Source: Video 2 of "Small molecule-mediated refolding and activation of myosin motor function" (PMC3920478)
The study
The authors work with purified myosin motor proteins and test how the small molecule EMD 57033 affects their stability, enzymatic activity and motor function, including after the myosin has been exposed to heat stress.

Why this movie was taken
It is an in vitro motility assay with purified proteins, no cells. A flow cell surface is coated with a lawn of heat-treated β-cardiac myosin (the methods describe a porcine preparation), which is not itself visible. Fluorescently labelled actin filaments (white on black; the dye is not named) lie on this lawn. The movie was recorded three hours after 10 µM EMD 57033 was added to the flow cell; a companion movie shows the same lawn without the compound. Single panel, inverted fluorescence microscope; the methods give 20°C for this assay. 100 frames, about 0.3 s apart, for about 30 s (clock at lower left, min:s). Scale bar 0.02 mm (20 µm). The paper does not say what the large bright spots at upper right are.

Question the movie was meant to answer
How do actin filaments behave on heat-treated myosin after incubation with the compound; do they stay in place or change position, and how many of them?

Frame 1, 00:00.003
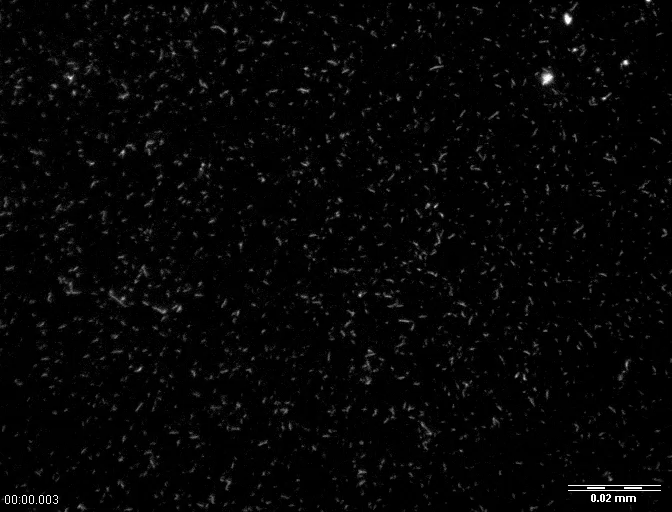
The working parts here are two purified proteins: an unseen lawn of porcine β-cardiac myosin fixed to the surface, and fluorescent actin filaments that report what the myosin does. In a normal motility assay, myosin heads bind actin, swing their lever arms as they release phosphate and ADP, then detach on binding fresh ATP. Because the motors are anchored, the filament glides, its direction set by its own polarity.

Heat can unfold the motor domain. Damaged heads may fail to bind, or may hold actin without cycling and act as tethers that drag against any working neighbours. The experiment asks whether myosin that was heated, then given EMD 57033 for three hours, can move actin, and what fraction of filaments it moves.

At the start, the surface carries roughly 800 separate filaments, mostly about 1–2 µm long with a few at 3–5 µm, in no common orientation. Their sharp outlines suggest that many are held close to the lawn, so some heads probably still bind actin. The short lengths could come from shear during preparation or from motors pulling filaments against stuck heads. Binding alone does not show recovery: one frame cannot separate gliding filaments from tethered ones.

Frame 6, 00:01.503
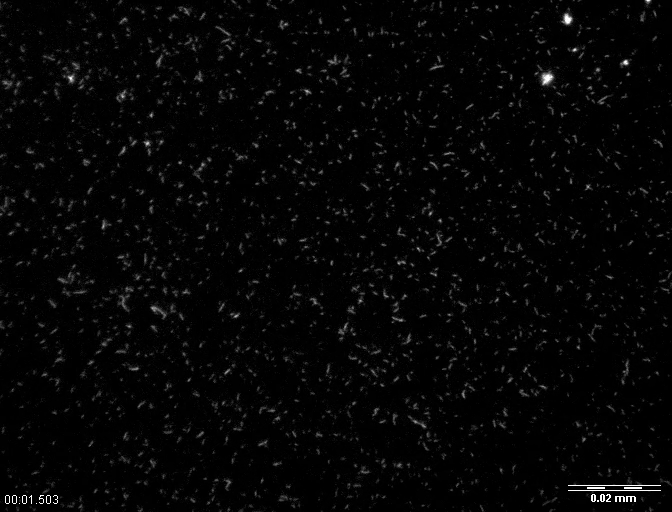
Much of the heated β-cardiac myosin lawn is moving actin: many filaments change position within 1.5 s, in all directions, while the large bright spots stay fixed. That argues against stage drift or bulk flow. Filaments that can be followed advance mostly along their own axis and keep their heading from step to step. The typical one covers about 1.1 µm, or roughly 0.75 µm/s, and the fastest tenth about 1.5 µm/s or more. This persistence fits gliding, not Brownian jitter. Enough heads must therefore be completing the ATP cycle, pulling and releasing in turn, to overcome the drag of any damaged ones.

Not every filament moves equally. About four in five of those followed shift by more than 0.3 µm; the rest hold their place, probably tethered by heads that bind without cycling. The few filaments longer than about 2.5 µm travel only about half as far. In the companion movie without the compound, about 97% of followed filaments stay within 0.3 µm over the same time. The movement therefore belongs to the treated lawn, although this pair alone cannot separate the compound from the three-hour wait.

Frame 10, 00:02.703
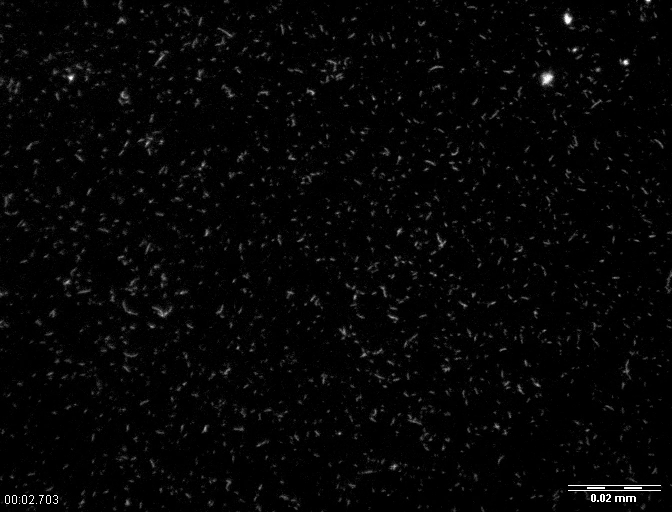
The heated β-cardiac myosin lawn keeps driving actin with no evident pause: over this 1.2 s many short filaments again shift in differing directions while the bright spots stay fixed. A loose cluster left of centre also breaks up as its filaments separate, as expected if each is driven independently along its own polarity.

The clearer new evidence is in filaments that do not travel freely. One of about 4–5 µm in the lower-left cluster stays near its place but becomes a longer, smoother arc, while its neighbour takes on a V shape, though that could be two crossing filaments. A filament of about 4 µm near the top, bowed at the start of the movie, now lies straight and moves less than 0.5 µm, so it is held without being visibly compressed. Actin is stiff at these lengths, so pronounced bending like the arc's probably means that working heads push one part against a point held by non-cycling heads. Thermal swinging of a partly detached filament remains possible. Active and impaired motors therefore probably coexist on this lawn, with longer filaments likelier to meet a tether.

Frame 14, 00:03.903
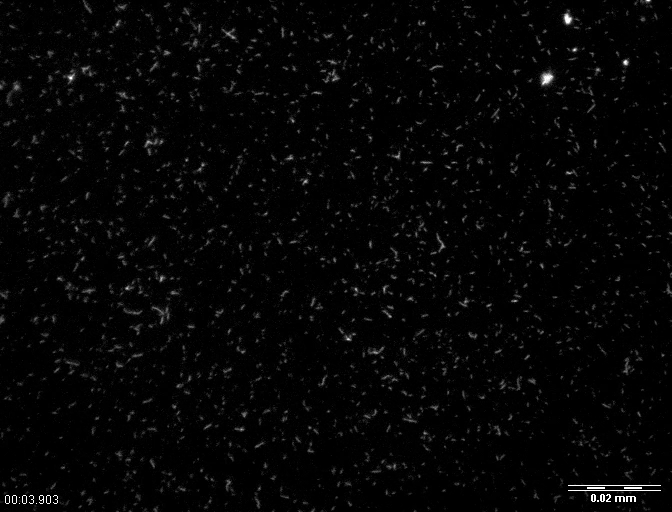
The heated β-cardiac myosin lawn keeps moving short actin filaments in mixed directions, with no clear slowing or collective stop. The field stays about as populated as before, so filaments are not leaving the surface in obvious numbers: enough heads hold each one while others release and rebind.

Held filaments keep changing shape. In the lower-left cluster, the arc flattens and the neighbouring V rearranges over successive frames, while both stay near their sites. A compact ring-like group at upper left also opens into separate pieces. This fits working heads pulling on actin that non-cycling heads restrain, although thermal motion of loose ends could contribute. Near the top, a long filament that keeps its place now appears crossed by another, suggesting that tethering is local to a filament's own contacts and that neighbours can pass over it.

At the far upper left, one cluster blurs into a diffuse patch, probably because part of it lifts from the lawn or moves during the exposure.

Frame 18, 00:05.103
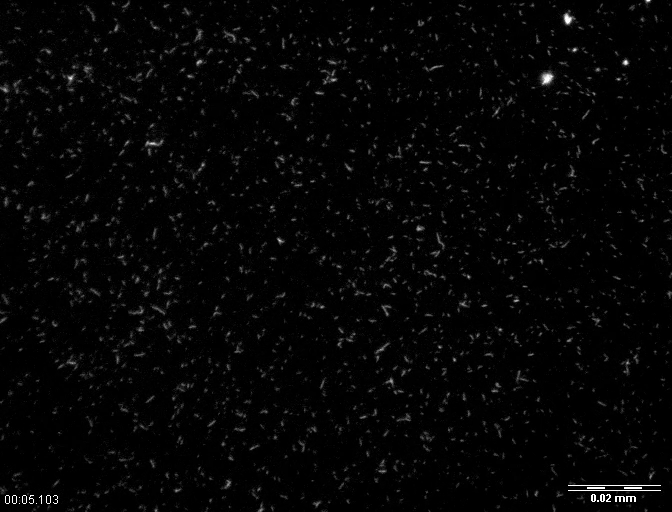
The heated β-cardiac myosin lawn continues to translocate actin at an unchanged pace, and the crossings noted earlier start to resolve as filaments part. In the lower-left cluster, one arm of the V leaves over successive frames and a single straight oblique filament remains. This favours two overlapping filaments over one sharply bent one, so the V no longer counts as evidence of buckling. The long filament near the top likewise stays roughly in place while its crossing partner shifts, as expected if each filament is driven or held by its own myosin contacts.

Just above that cluster, a short filament advances by roughly 1.5–2 µm in 1.2 s while turning steadily. Its free leading end probably swings before binding the next heads, so it can change course without a tether.

The compact group at upper left keeps its site but condenses into a bar with a side branch. Non-cycling heads probably anchor it, though actin sticking to actin is also possible.

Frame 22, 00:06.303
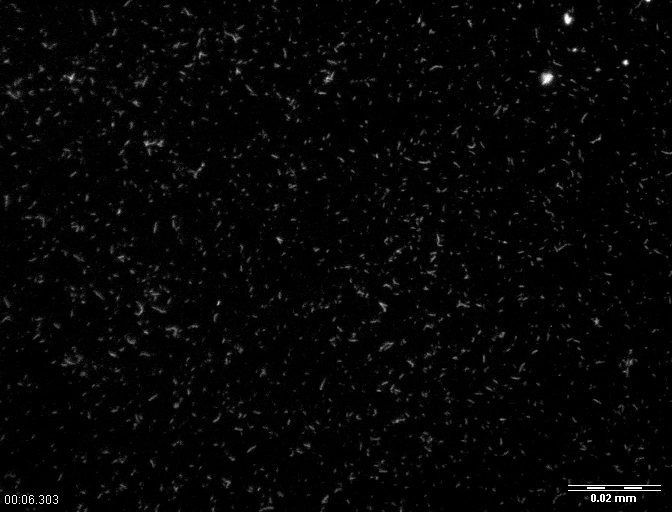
The heated β-cardiac myosin lawn keeps short actin filaments moving in mixed directions, and two filaments now show gliding giving way to a hold. In the left part of the field, a straight filament of about 2 µm glides along its own axis for the first 0.6–0.9 s, covering just over 1 µm. It then stops with its orientation unchanged while small neighbours pass. It has probably met heads that release rarely, so short filaments can also be caught and length alone does not decide mobility. In the lower-left cluster, the flat arc curls into a C near its site, as stiff actin would if working heads drove one part against a held part, although a second overlapping filament is possible.

The bar with a side branch also keeps its site, with only its short arms shifting. This fits a shared anchor with free filament parts being pulled or swinging thermally; the frames cannot separate these.

Filaments look softer on the left side than on the right from the start, so uneven focus could also explain the diffuse patch I earlier attributed to lifting or rapid motion.

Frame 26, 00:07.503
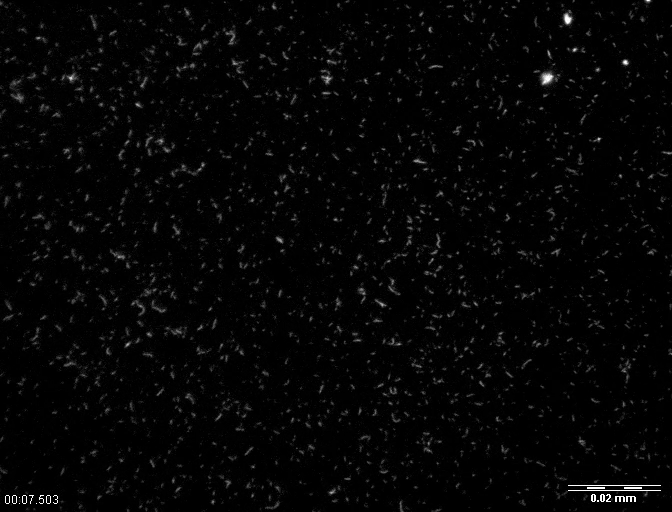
The heated β-cardiac myosin lawn still drives short filaments in mixed directions, while a few fixed sites continue to hold actin. The best example, in the upper-left part of the field, is a branched shape whose bright right end stays put. The rest spreads into a U and then a shallow wave spanning about 6 µm. Actin resists bending on this scale, so a single filament would probably need working heads pushing it against an anchor. The span exceeds that of most filaments here, however, so two or more overlapping filaments are equally possible, and the bends would then be joints.

The nearby bar loosens into several arms without leaving its site, which favours a lasting shared anchor. The straight 2 µm filament has now held for about 1.5 s since it stopped gliding, whereas its curved neighbour changes shape in place. Such persistence suggests heads that release rarely, though non-cycling heads cannot be told from other sticky surface contacts.

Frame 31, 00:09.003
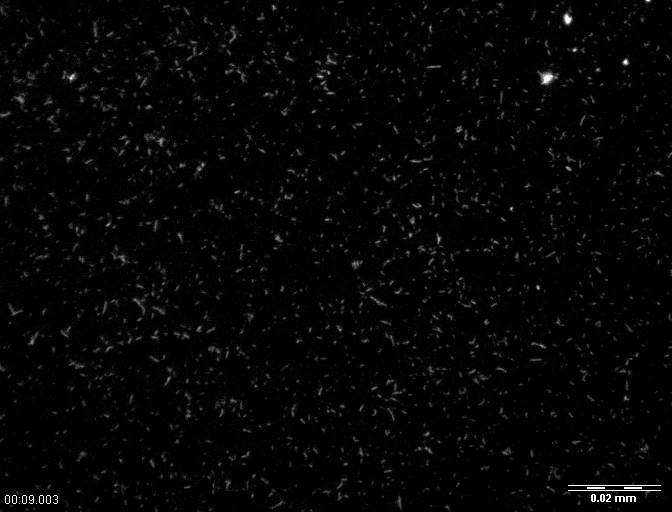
The heated β-cardiac myosin lawn goes on driving short filaments in mixed directions, and one held structure now resolves. The shallow wave of about 6 µm first flattens; then, by 1 s into the interval, its left part separates while a short oblique piece of roughly 3 µm stays at the bright anchored end. This favours overlapping filaments over the single buckled one I considered, although working heads pulling actin against a fixed point could also have snapped it; no break is resolved.

At the left edge, two nearby filaments meet end to side and form a V or Y that lasts for the rest of the interval, so such branched outlines need not be one bent filament.

The straight 2 µm filament has now held for about 3 s, while its curved neighbour becomes more compact and shifts by about 1–2 µm. Only a few micrometres separate them, so the hold is probably local to a filament's own contacts rather than reflecting a dead patch of lawn.

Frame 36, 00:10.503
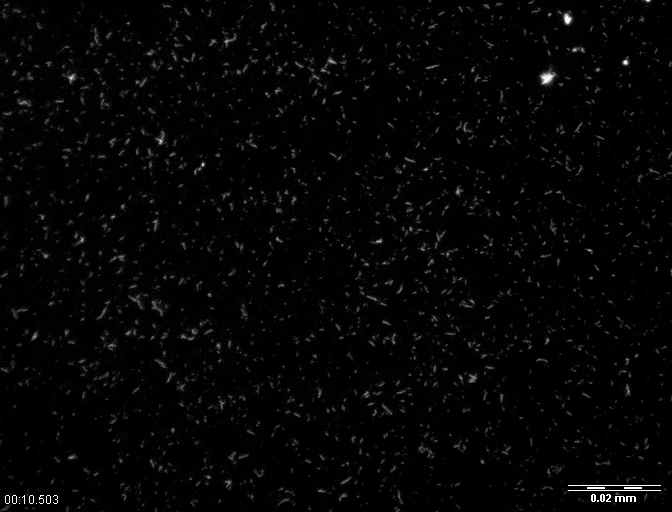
The heated β-cardiac myosin lawn keeps short filaments moving in mixed directions, while the held oblique piece left after the 6 µm wave separated gives a clearer sign of compression. It first straightens to about 3–4 µm. Over the next 0.9 s its lower tail curls into a hook, while the brighter upper end stays put and the whole shortens. Myosin-II is known to drive actin pointed end first, so working heads may be pushing the rear toward a leading end that non-cycling heads hold. Actin is too stiff for thermal bending to be the easy explanation, but a second overlapping filament sliding along it could look the same.

The nearby loosened bar gathers again into a compact cross without leaving its site. Its loosening was therefore not progressive release; its parts probably swing or are pulled around a lasting anchor. In mid-field, a straight filament of about 3 µm, with a short piece trailing at its rear, creeps only about 1 µm along its axis while neighbours shift further, so drag can slow a filament without buckling it.

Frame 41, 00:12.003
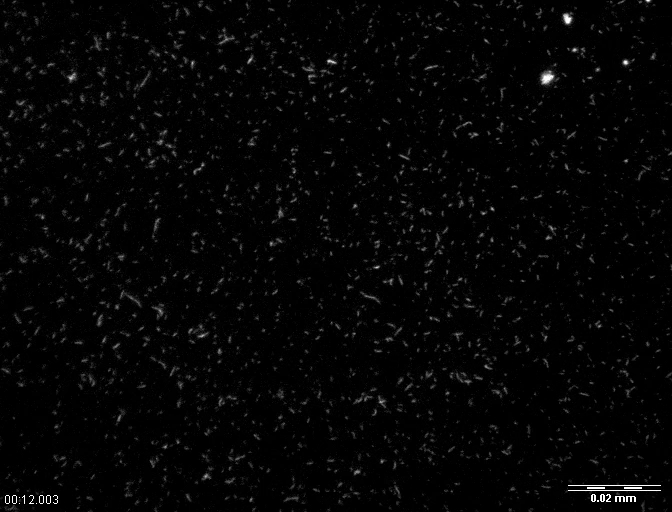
The heated β-cardiac myosin lawn keeps moving short filaments in mixed directions, and a mid-field filament shows gliding passing into a hold. Having crept before, it slides about 1.5 µm along its axis within 0.6 s. Its leading tip then stays fixed for the remaining 0.9 s while the short piece behind closes up on its rear, so non-cycling heads have probably caught the front.

At upper left, the hooked filament keeps its site and settles into a small S, so its bend lasts. Well above it, a separate oblique filament of about 2 µm seems to grow to 4–5 µm because short filaments meet its ends. The straight filament on the left side likewise seems to reach about 3–4 µm when a small one lines up below it. Chance alignment explains both; polymerisation is unlikely at this speed.

The forked lower-left filament moves about 1–1.5 µm and straightens to roughly 5 µm; a short filament crossing its front makes a small hook there. The compact cross loosens again at its site, which supports a lasting anchor.

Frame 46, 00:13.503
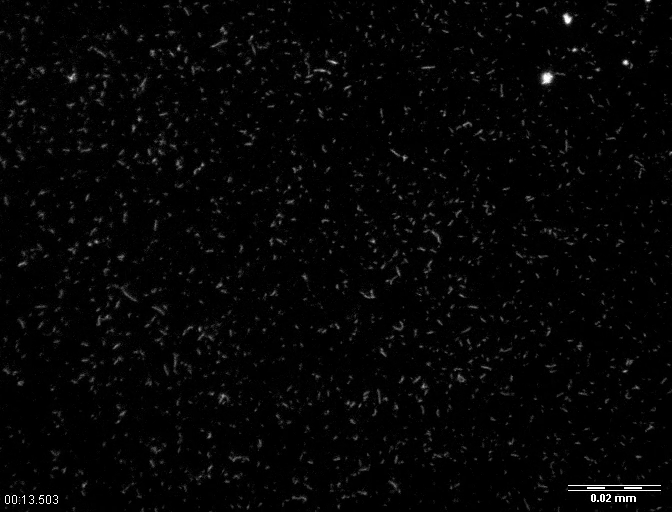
The heated β-cardiac myosin lawn keeps moving short filaments in mixed directions, while the mid-field filament that had slid now stays caught. Its front does not move for the whole 1.5 s. The short piece that had closed up on its rear turns upright, so the outline shrinks from about 4 µm to a hook of roughly 3 µm. The hook is therefore probably two filaments touching, with the second starting to leave on its own course, not one filament buckling.

The lower-left filament glides on by about 1.3 µm. The short filament that made its hook slides clear within 0.9 s and lies just below, then another faint short one meets the front, giving a smooth arc of about 6 µm. The straight upright filament on the left side returns to about 2 µm once its small neighbour leaves, and the oblique filament at upper left also shortens as companions part from it. Short driven filaments thus keep meeting and leaving slower or held ones, which changes outlines without bending or cutting actin.

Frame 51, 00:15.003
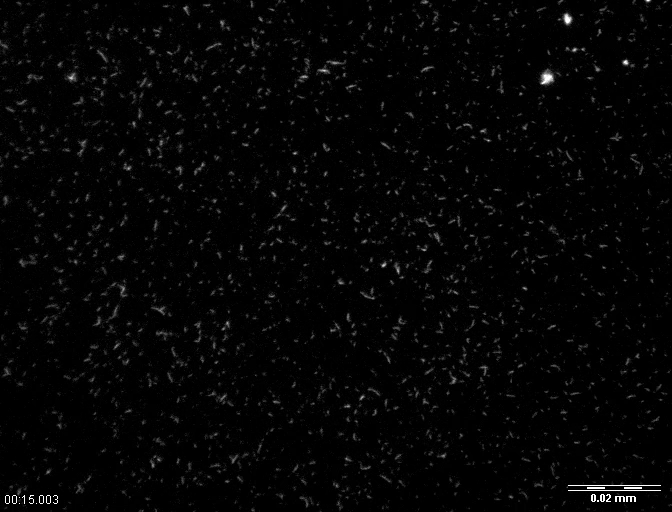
The heated β-cardiac myosin lawn still moves short filaments in mixed directions, and the lower-left arc that had been gliding now crumples. Its rear keeps advancing through the first 0.6 s. The front then stalls while the rear comes on by about 2 µm in 0.9 s, folding the filament into a bent piece and then a zigzag and hook. This is the most direct sign so far of working heads pushing actin against a front held by non-cycling heads. The oblique piece just below was already a separate short filament before the folding began, and a second short one joins it end to end, so it is not a severed fragment.

Elsewhere the fastest short filaments cover about 2.5 µm in 1.5 s, close to the 1.5–1.7 µm/s reported for human β-cardiac heavy meromyosin under other conditions (PMC12597268). By contrast, filaments of about 3 µm in the upper middle of the field keep their places.

A short upright filament above the crumpled one barely moves, while the forked group at the left edge flattens without leaving its site. Driven and restrained actin therefore still coexist, with no sign that motility is fading.

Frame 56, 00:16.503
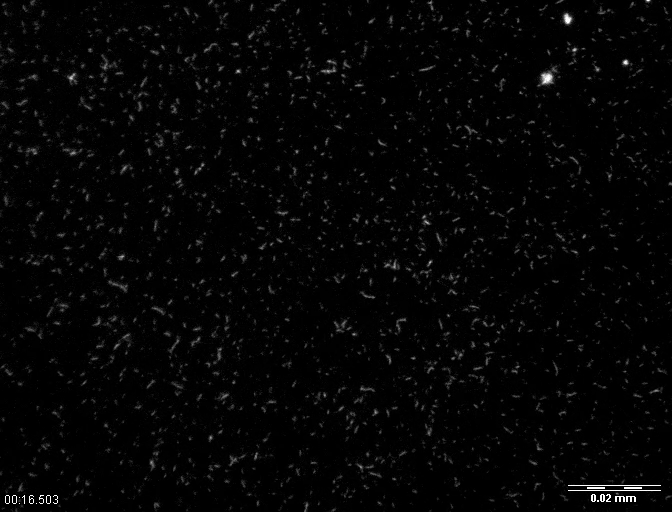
The heated β-cardiac myosin lawn goes on moving short filaments in mixed directions, and the crumpled lower-left actin now straightens. Its hook keeps much of its shape for about 0.6 s, then opens over the next 0.9 s, through a forked outline, into an oblique bar of roughly 4 µm. The front moves on by about 2 µm as this happens, so the hold on it has probably let go and working heads draw the folded rear out behind it. Elastic recoil of bent actin would help. The pair of short filaments below parts and is lost among its neighbours while the hook remains, as expected of independent filaments.

Near mid-field, several short filaments come to radiate around one site within about 1 s. Chance crossing of independently driven filaments seems likeliest, but they could share a sticky contact. The short upright filament on the left side still holds, whereas the forked left-edge group loosens into faint pieces, so local holds differ in how long they last.

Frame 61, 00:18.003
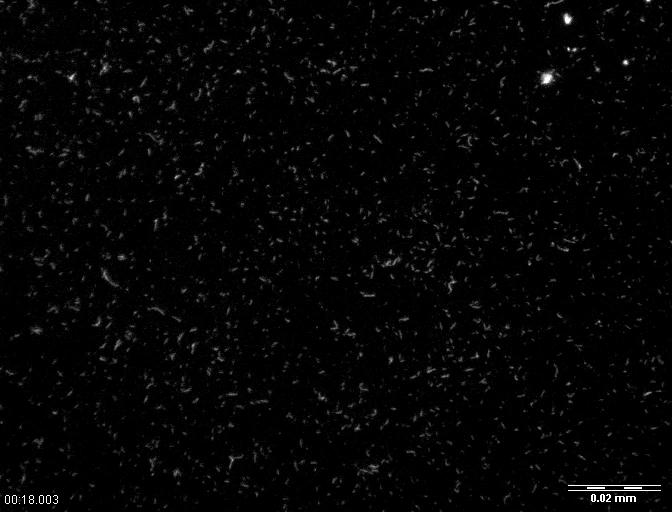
The heated β-cardiac myosin lawn keeps short filaments moving in mixed directions, and the straightened lower-left filament glides on. Within 0.6 s its upper-left front meets a separate short upright filament, and together they outline an L of roughly 5–6 µm. The lower-right rear then draws in by about 2 µm over the last 0.9 s, leaving a smooth, steeper arc. A rear that follows a turning front is what working heads produce when they move actin along its own axis, so the earlier hold here has let go. The collision may also have turned the front.

The filaments radiating near mid-field draw into a compact wedge and then part into two groups by about 1.2 s. This favours the chance crossing I proposed over a lasting sticky contact. By contrast, the short upright filament on the left side, the compact upper-left group and a roughly 3 µm mid-field filament keep their sites. Durable local restraints therefore persist alongside motors that are still cycling.

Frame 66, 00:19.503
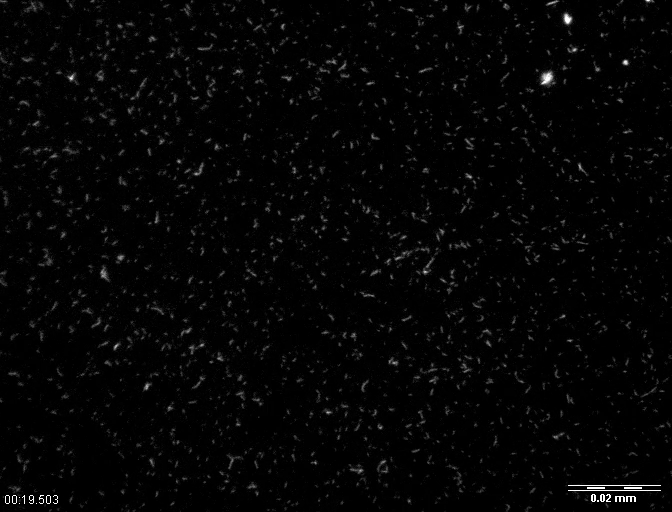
The heated β-cardiac myosin lawn keeps moving short filaments in mixed directions, but the lower-left filament is caught again. Its rear continues to draw in for about 0.9 s while the upper end, where it met the short filament, stays near its site, so the arc of roughly 4–5 µm collapses into a bright, compact wedge of 2–3 µm. Working heads are probably still pushing the rear toward a front held by non-cycling heads, with the two filaments now overlapping.

The short upright filament on the left side also changes. A passing filament meets its upper tip, its lower end draws up until it is compact, and by the end it is straight again about 1 µm further along. Its long hold is therefore loosening, perhaps because the contact disturbed it.

Below mid-field, a small hook of actin opens into a smooth arc within about 1 s, consistent with bent actin relaxing as a restraint or push eases. Near the bottom, a Y-shaped group keeps its place and form for the full 1.5 s. Restraint therefore remains local, with no sign of motility fading.

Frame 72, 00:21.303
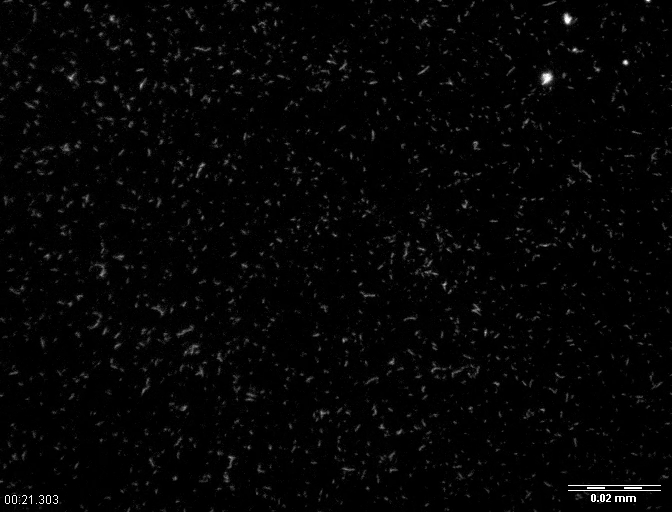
The heated β-cardiac myosin lawn keeps moving short filaments in mixed directions, and one of its longer-lasting holds now gives way. The short upright filament on the left side sets off lengthwise from the start of the interval and covers about 3.5 µm in 1.8 s, keeping its orientation. At nearly 2 µm/s it is among the fastest here, so its restraining heads have probably let go completely and the lawn beneath it is active.

The collapsed lower-left filament stays caught, but its wedge opens into a hook, and a thin tail appears above it after about 0.9 s. Bent actin springing back as the push eases could do this, though the tail may be a separate filament. Just below, two short pieces meet and form a C.

Farther up and to the right, a hooked piece crumples into a compact triangle and then straightens into a 3–4 µm bar at the same site within 1.8 s. This fits competing drive and restraint, with overlapping filaments still possible. The compact upper-left group holds throughout.

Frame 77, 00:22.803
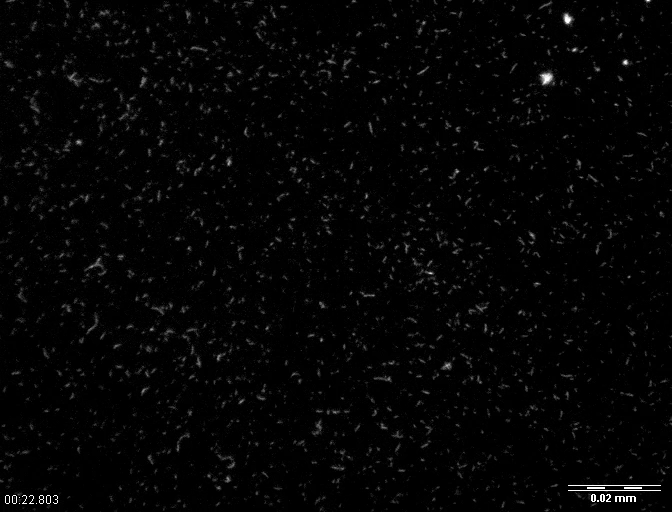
The heated β-cardiac myosin lawn keeps moving short filaments in mixed directions, and three longer shapes rearrange. Below the lower-left hook, the C barely changes for about 0.6 s, then unbends. By the end it is an oblique, slightly wavy strand of roughly 5 µm, with its upper part near the original site. The C formed from two short pieces, so it is probably two filaments held end to end while working heads draw the lower one outward.

The hook's left arm lengthens, ending as a fork, so its front has probably found working heads on a new path. The thin tail I described above it does not persist as a tail. Only a short piece remains there and finally meets the hook, so the fork is probably at least two overlapping filaments.

Near the bottom, the forked upright group changes into a hook as one arm is drawn out to the side, while a separate clump just below it stays put. Drive and restraint therefore still coexist, without visible fading.

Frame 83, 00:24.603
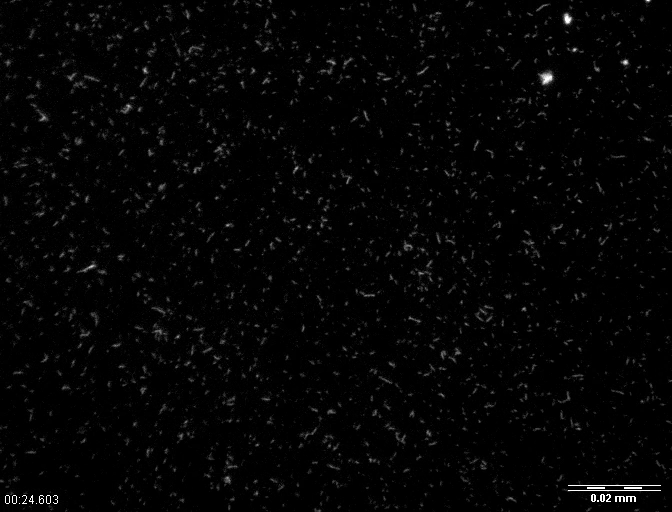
The heated β-cardiac myosin lawn keeps moving short filaments in mixed directions, while the lower-left fork folds into a single bar. Its right-hand branches shrink or draw in during the first 0.9 s, leaving a straight bar of about 4–5 µm, brighter than most single filaments here, and the whole shifts about 1.5–2 µm toward its left end. Working heads have probably slid at least two overlapping filaments into line as the longer one moves on, although closer contact with the lawn could also brighten them.

The wavy strand below it straightens for about 0.3 s, then parts: by 0.6 s a gap separates an upper strand from a lower J-shaped piece, and by the end a small hook remains with a separate piece beside it. Because two short pieces had joined to make it, two filaments pulling apart is likelier than severing.

Between these and mid-field, an angled filament keeps its site throughout while small neighbours shift, so restraint remains local and motility shows no obvious fading.

